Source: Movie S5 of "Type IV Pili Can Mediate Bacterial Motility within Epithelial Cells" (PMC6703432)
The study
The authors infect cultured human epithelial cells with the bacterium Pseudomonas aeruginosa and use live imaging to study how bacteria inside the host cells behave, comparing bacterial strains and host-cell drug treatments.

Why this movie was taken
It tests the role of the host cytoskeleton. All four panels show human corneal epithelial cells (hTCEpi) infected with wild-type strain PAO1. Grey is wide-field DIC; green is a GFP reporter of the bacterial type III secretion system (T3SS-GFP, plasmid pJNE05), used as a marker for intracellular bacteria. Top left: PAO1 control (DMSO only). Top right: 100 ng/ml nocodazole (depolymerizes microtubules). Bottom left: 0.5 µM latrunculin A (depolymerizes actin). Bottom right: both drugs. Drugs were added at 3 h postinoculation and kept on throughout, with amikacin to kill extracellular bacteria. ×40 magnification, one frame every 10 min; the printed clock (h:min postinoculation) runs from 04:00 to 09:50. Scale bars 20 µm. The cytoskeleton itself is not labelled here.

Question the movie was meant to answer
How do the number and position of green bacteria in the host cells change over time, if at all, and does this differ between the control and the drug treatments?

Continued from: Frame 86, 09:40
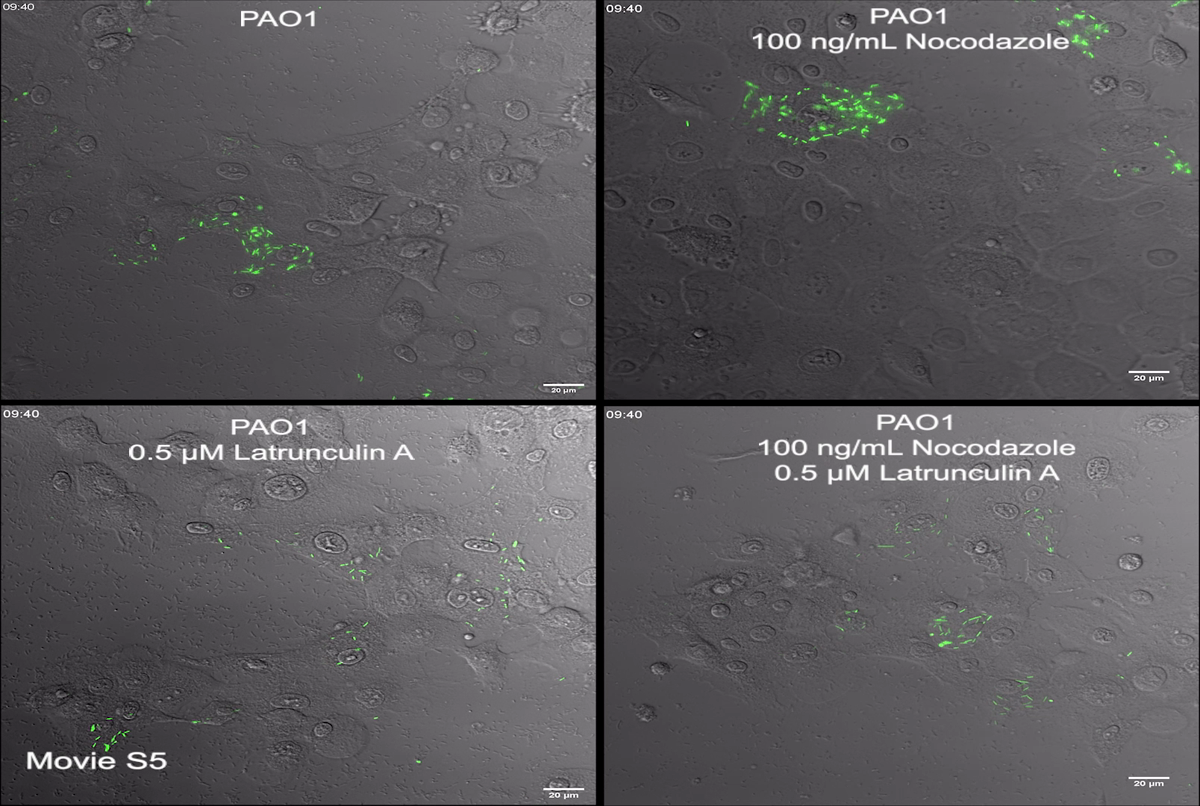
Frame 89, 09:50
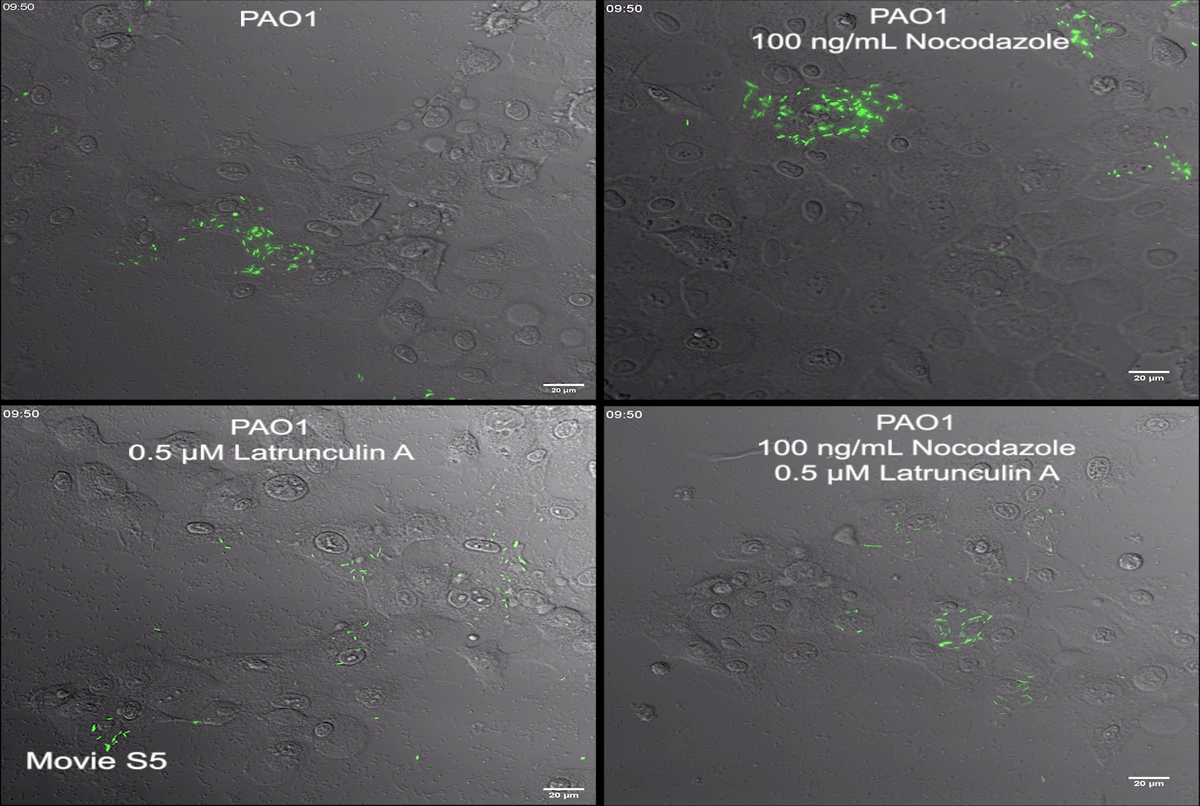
The bacteria end the movie mostly still. In the control and latrunculin cells the pattern is nearly identical to 10 min before. In the main nocodazole cell, a few rods along the lower margin change position and angle and some at the crowded end bunch together, while most, including several near the upper edge, stay put. Rods in another nocodazole cell continue to shift around a nucleus without a sharp rim. With both drugs, the main cell's rods remain along its border with only small changes.

Small bulges appear beside nocodazole cells with little or no reporter, yet the loaded cell remains spread.

Overall, bacteria multiplied and dispersed in all four conditions, then slowed and stopped cell by cell: earliest with latrunculin, next in the control, latest in nocodazole and double-drug cells. In several hosts the arrest came as the nucleus became sharply outlined, which fits host death followed by amikacin entry, though nothing here reports membrane leakage. Signal then fell. Intact actin or microtubules therefore seem dispensable for the spread, but single fields, unequal starting loads and unverified drug action prevent comparison of rates.

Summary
*P. aeruginosa* survives inside corneal epithelial cells, switches on its T3SS genes and multiplies as separate rods that spread through the host rather than packing into colonies. At 04:00 few host cells hold reporter-positive bacteria. By 05:30 these have increased and dispersed with nocodazole, with latrunculin and in the control's main cell; by 07:10 the doubly treated main cell also carries a scattered group. The main nocodazole cell rises from about ten rods to many dozens by about 08:10. Division probably supplies most of this, with some new T3SS expression. The bacteria then stop moving and increasing, one host cell at a time: from 04:30 to 06:40 in three latrunculin-treated regions, about 07:30 in the control's main cell, and gradually after 08:10 in the main nocodazole and doubly treated cells. In several hosts the nucleus becomes a sharply rimmed oval at about that time. This fits host death that lets amikacin in, an effect known from other work (PMC8853526). Reporter signal then falls, most with latrunculin and with both drugs. Host cells bleb from about 05:00–05:30 in all four conditions, and some control cells retract from 06:40.

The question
Partly answered. Reporter-positive bacteria increased and spread within host cells in all four conditions, then arrested and faded slightly. The 04:00, 05:30 and 07:10 frames show the rise and spread; 08:50 and 09:40 show nearly the same rod positions in the control and latrunculin, and only partial movement in nocodazole and double-drug cells. Neither drug, alone or together, visibly confined the bacteria or made them clump as pilus mutants do in a companion movie, so intact actin or microtubules do not seem to be required. The conditions did differ: nocodazole gained most, latrunculin stalled earliest and declined, and the double treatment started late. With one field each, unequal starting loads, no cytoskeletal label and only GFP-positive bacteria counted, these differences cannot be assigned to the drugs. Ten-minute sampling cannot show how the bacteria move.

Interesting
1. Bacteria stop moving when their host's nucleus becomes sharply outlined: about 04:20 and 06:20–06:40 in two latrunculin cells and 07:30 in the control's main cell. In a nocodazole cell whose nucleus stays soft-edged, rods move to the end. The link is clear in these cells but not universal, since one latrunculin group stilled from 05:00, before the rim appeared. A membrane-permeability dye would test whether amikacin entry is the cause.

2. Blebbing and retraction occur in host cells with little or no reporter, while the heavily loaded nocodazole cell stays spread. Toxin injected earlier, or unlit bacteria, could explain this. I am fairly confident of the mismatch in these fields. A constitutive bacterial label, an *exoS* mutant and a host death dye would help.

3. Signal peaks and then falls in every condition: from its highest point to 09:50 by roughly a third with latrunculin and with both drugs, less in the others. Crowding is a poor explanation, because lightly loaded latrunculin cells stall first. Bacterial death, reporter loss or bleaching remain possible; confidence is moderate, since focus affects counts. Confocal stacks with a constitutive label and viable counts would separate these.

